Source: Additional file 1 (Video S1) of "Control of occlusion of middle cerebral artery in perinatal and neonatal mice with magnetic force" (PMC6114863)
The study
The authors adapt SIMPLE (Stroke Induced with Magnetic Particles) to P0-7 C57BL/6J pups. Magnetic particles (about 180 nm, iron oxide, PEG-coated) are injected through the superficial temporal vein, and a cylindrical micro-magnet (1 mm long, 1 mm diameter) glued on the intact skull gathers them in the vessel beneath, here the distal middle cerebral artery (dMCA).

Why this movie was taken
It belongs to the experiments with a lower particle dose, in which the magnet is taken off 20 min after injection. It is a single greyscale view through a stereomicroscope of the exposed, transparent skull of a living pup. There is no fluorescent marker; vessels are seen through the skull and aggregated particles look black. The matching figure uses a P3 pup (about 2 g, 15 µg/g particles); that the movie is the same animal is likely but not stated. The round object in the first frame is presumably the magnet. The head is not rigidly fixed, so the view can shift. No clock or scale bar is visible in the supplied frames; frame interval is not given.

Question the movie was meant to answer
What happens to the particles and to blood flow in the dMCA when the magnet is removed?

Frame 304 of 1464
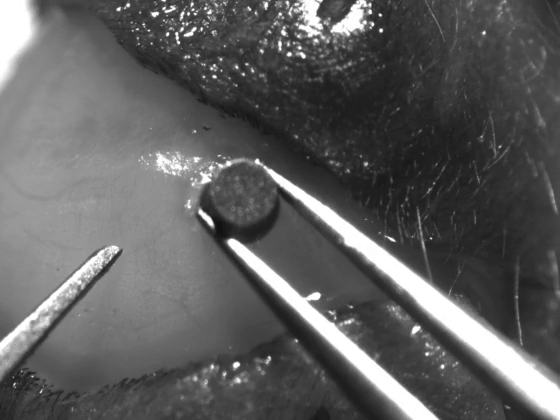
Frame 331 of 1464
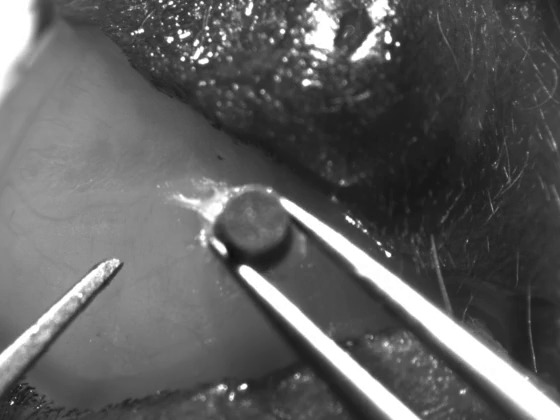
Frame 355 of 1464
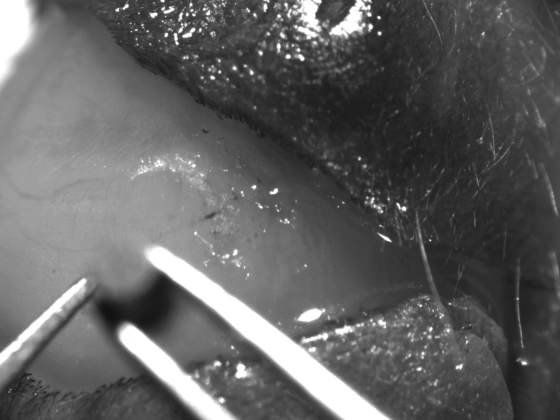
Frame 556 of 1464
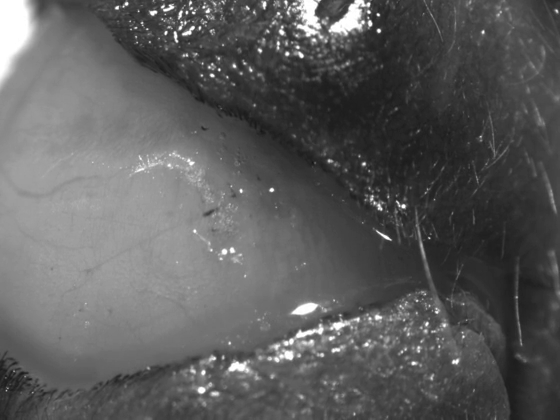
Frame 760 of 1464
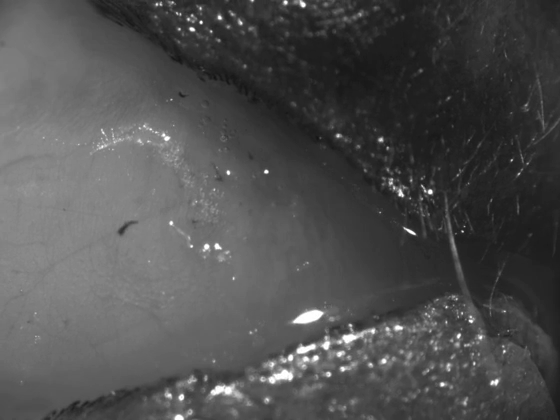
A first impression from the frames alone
Removing the magnet does not free the plug: it holds, then yields late as one compact mass. Seen: the streak keeps its place relative to the glue residue from its exposure until after frame 709, then moves about three of its own lengths in two successive views (733-760) and stays compact. If only magnetic force had held it, it should have started to disperse at once. A delayed, near all-or-none release suggests a second hold. Candidates (inference) are wall adhesion, residual particle-particle attraction, platelets or early clot, or a pressure drop that builds slowly. Related work in P3 pups found platelets and white cells beside such aggregates (PMC8850623, cited in the notes). The elapsed time is unknown, so the delay cannot be given in minutes.

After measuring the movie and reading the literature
Particle plug outlasts its magnet by 14 seconds
In one mouse pup, the main clump of magnetic particles stayed put in the artery for about 14 seconds after the magnet was lifted away, while two small dark bodies moved downstream of it, and the clump then slid off and jammed at the next branch point.

The cause of what follows is untested: there is one movie, one pup, no platelet or fibrin label, and the view was disturbed just before the key moment.

What is seen is clear. When the magnet is lifted from this pup's skull, the black aggregate in the artery beneath does not leave with it. The movie is a series of stills. Matching them to Fig 5c, where the 1 s and 15 s panels correspond to frames 379 and 733, gives about one second per still. In skull coordinates the streak keeps its place in 14 of 14 stills, with an SD of about 0.4 px and no measurable loss. It then moves 37 and 34 px, about three of its lengths, bends, and stops at a branch. The first reader's observation stands, and the missing delay is about 14 s.

The reading needs narrowing. During the hold two small dark bodies travel down the same vessel. A wide search gave ten detections in views 1-9, nine on the vessel line and one just past its fork, and none in views 10-14. The second body moves at 22-35 px per second, close to the plug's later speed. The same measure finds the bodies visible by eye after the plug lodges. So the distal vessel had flow in the first seconds, though flow just before release is not shown. Whether blood leaked past the plug or joined from a side branch is unknown, and the bodies' origin is inferred.

The plug then sits at the branch for about 17 s, its darkness falling from 50 to 21, before creeping along the side vessel; it is still there at the end. Stick-slip under a brief non-magnetic hold is the best reading. Wall friction, cohesion, jamming and early thrombus all remain; platelets and white cells do lie next to such aggregates in P3 pups (PMC8850623).

Two results count against a wider claim. Magnification changed about three seconds before release and the view was still shifting, so a nudge may have set the timing, although larger shifts later did not move the lodged plug. And in the second pup (Fig 6a) material is already in the open vessel at 1 s.

The paper shows the positions at 1 and 15 s without remarking on the delay. Its Fig 4 shows higher-dose plugs still in place a day or more after magnet removal. A hold that outlasts the magnet is therefore known in kind. What is left as new is its brief, low-dose form, timed in one animal, with small bodies passing early. Modest interest.

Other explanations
1. Platelet, leukocyte or fibrin glue: about 25% as a main contributor. For: 20 min dwell; platelets and white cells lie next to particle aggregates in P3 pups under SIMPLE (PMC8850623). Against: release in about 14 s and later erosion need no clot; in another system dextran coats prevented occlusive co-aggregates (PMC6176021; different particles). No marker in this movie.

2. Handling triggered the slip: about 30%. For: magnification changed about 1.25x between views 11 and 12 and the view shifted several px up to view 15; it had been nearly still before. Against: larger shifts (about 75 px at view 27, 29 px at view 28) moved the lodged plug less than 2 px, and the second slip came with only 2-3 px shifts. This rival explains the timing, not the hold itself.

3. Slowly rising pressure (pups cooled on ice for anaesthesia): about 25% contributing. Against: bodies already moved at similar speed at views 3-6. Pressure was not measured.

4. Residual field from the magnet in the forceps: under 5% for the whole hold. Already displaced in f355, out of view from f379. An off-screen magnet cannot be strictly excluded.

5. Image artefact: under 3%. The streak leaves while glue landmarks stay; offset bands are near blank.

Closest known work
Nearest: PMC6114863 (source, opened), same event at 1 and 15 s in Fig 5c, and plugs persisting after magnet removal at higher dose in Fig 4. Left as new: the 14-of-14-view hold measured at about 1 s steps, the two bodies moving during it, and the second hold with erosion, all in one pup.
PMC8850623 (opened by passages): magnetised red cells, reversible dMCA occlusion in P3 pups; platelets and white cells beside SIMPLE aggregates. No release latency in the passages read.
PMC5176088 (opened by passages): nanocapsule clusters at tumour vessel walls, reversible on magnet removal; no delayed slip in the passages read.
PMC6176021 (opened by passages): particle and NET co-aggregates under a magnet in rabbit ear vessels; dextran or albumin coat prevented occlusion.
PMC6681042 (opened by passages): clotting during magnetic capture in ex vivo umbilical artery.
PMC7990195 (search result only): model of micro-emboli breaking off clots.
The original adult SIMPLE paper (reference 18) was not found in the searches, so it may already describe such a hold.

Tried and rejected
Creep or shrinkage before release: none above scatter. Bodies with the magnet still on: none obvious, but f1-f151 are heavily compressed and later views carry forceps, so not a valid negative. Bodies in views 10-14: none found in the wide search, whose background leaves each view out; in a check, views 10-11 show only a fading remnant at the fork. View 0 unusable because of forceps. Whether the bodies match mass lost by the plug: body 2 has about 3-4 darkness units, within the plug's own scatter, so undecided. In the positive control some offset bands also held dark bodies in neighbouring vessels (views 18, 20, 24, 25, 35, 36), so after lodging the spread is not confined to one vessel. First segmentation run gave no output, redone as a check.

